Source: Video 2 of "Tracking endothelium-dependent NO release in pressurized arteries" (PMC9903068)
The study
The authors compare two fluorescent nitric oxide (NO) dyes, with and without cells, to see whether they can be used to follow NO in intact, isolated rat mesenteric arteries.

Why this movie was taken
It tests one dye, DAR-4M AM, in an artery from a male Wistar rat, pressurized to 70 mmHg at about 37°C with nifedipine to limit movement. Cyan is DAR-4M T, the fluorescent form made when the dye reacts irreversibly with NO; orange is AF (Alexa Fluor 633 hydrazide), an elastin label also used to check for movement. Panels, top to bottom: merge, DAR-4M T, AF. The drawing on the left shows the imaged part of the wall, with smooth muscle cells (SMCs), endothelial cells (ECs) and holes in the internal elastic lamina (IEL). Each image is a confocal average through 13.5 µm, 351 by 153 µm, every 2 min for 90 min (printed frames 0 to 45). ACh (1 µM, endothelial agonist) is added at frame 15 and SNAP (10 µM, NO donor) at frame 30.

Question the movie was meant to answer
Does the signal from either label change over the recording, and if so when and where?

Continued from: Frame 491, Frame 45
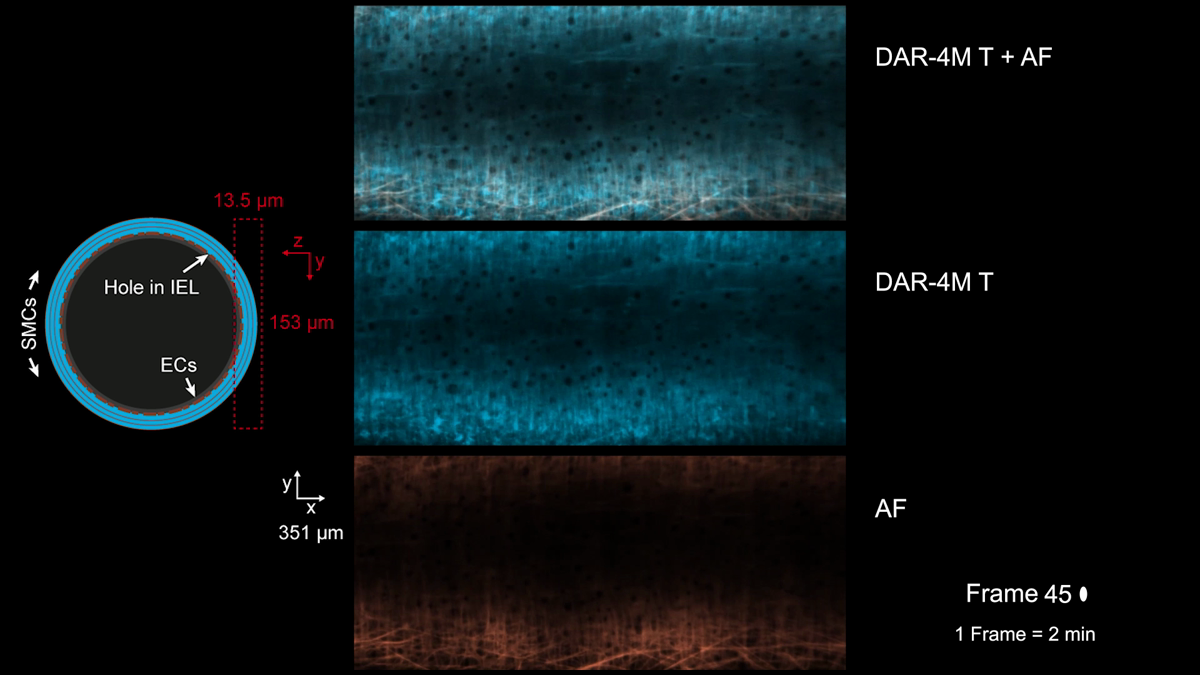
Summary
In this artery wall, endothelial NO can diffuse through and past the elastic lamina into smooth muscle, where loaded dye can trap its oxidised products irreversibly as DAR-4M T. The signal therefore reflects accumulated product minus leakage and bleaching, not the NO level at that moment.

In the unstimulated artery, DAR-4M T faded by about a fifth to a minimum near frame 8 (16 minutes), then turned slowly upward before any drug. ACh, added at 30 minutes (frame 15), did not change that pace at first; the rise steepened from about frame 21 or 22 and continued to frame 30. SNAP, added at 60 minutes (frame 30), accelerated dye conversion from frame 31. DAR-4M T climbed fastest to frame 36, slowed to about 40, and was still rising at 45. The absolute gain was largest in smooth muscle; the proportional gain was larger over the lamina toward the middle of the imaged wall.

The wall slid by up to about 6 µm relative to the start, most at frame 30, but both edges moved together, so the artery neither dilated nor contracted much under nifedipine.

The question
Yes, DAR-4M T changes: it falls before ACh (0 to 8), drifts up slowly across the ACh addition (8 to about 21), rises faster late in ACh (22 to 30), and rises strongly after SNAP (31 to 45), to about three times its level at frame 30. The gain is at both muscle edges and over the lamina, whose holes brighten with the sheet but stay dimmer than it.

AF changes too, in a different way: it fades by about a quarter by frame 22, mainly toward the middle, then holds roughly steady and recovers slightly from about frame 39, with the same pattern throughout. It therefore cannot account for the SNAP rise, although its last increase suggests that part of the final DAR-4M T jump is positional.

The movie clearly answers when and where the signals change, and shows a response to donor NO. It only partly answers whether the dye follows endothelial NO, because the upward drift began before ACh, did not change when ACh was added, and has no eNOS-blocked or time-matched control here. In the companion movie of the other dye, Cu₂FL2E, the signal likewise climbs gradually from about frame 8. The sizes given are display brightness, not calibrated concentrations.

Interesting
1. The lamina holes are about 30% dimmer than the surrounding sheet in DAR-4M T after SNAP, and nearly as much so (about 25 to 30%) before it; they only become easier to see as the sheet brightens about fourfold. Elastic lamina is autofluorescent in other rat arteries [PMC3554626], which could explain the starting pattern, but the gain needs product in or near the lamina, so some signal may be extracellular. Confidence is moderate, since the averaged slab overlays layers. Thin optical sections, and elastin incubated with dye with and without NO, would test this.

2. Smooth muscle keeps bright spots from baseline. They brighten after SNAP, but proportionally less than the muscle between them, so part of their signal was probably there before the added NO. Dye may concentrate in organelles or in particular cells, or the spots may include autofluorescence, making brightness partly a map of loading rather than NO. The spots are clear, but their identity is uncertain. Lysosome, mitochondrial and nuclear markers, and an unloaded artery, would test it.

3. No distinct endothelial signal appears during ACh, even though endothelium is the expected NO source; the axial lines coincide with AF, so they are probably lamina rather than endothelial borders. Endothelial cells may load poorly or export dye, or their thin layer may be lost in the average. Confidence is low. Luminal loading, thin sections and an endothelial marker, with and without eNOS inhibition, would separate these.

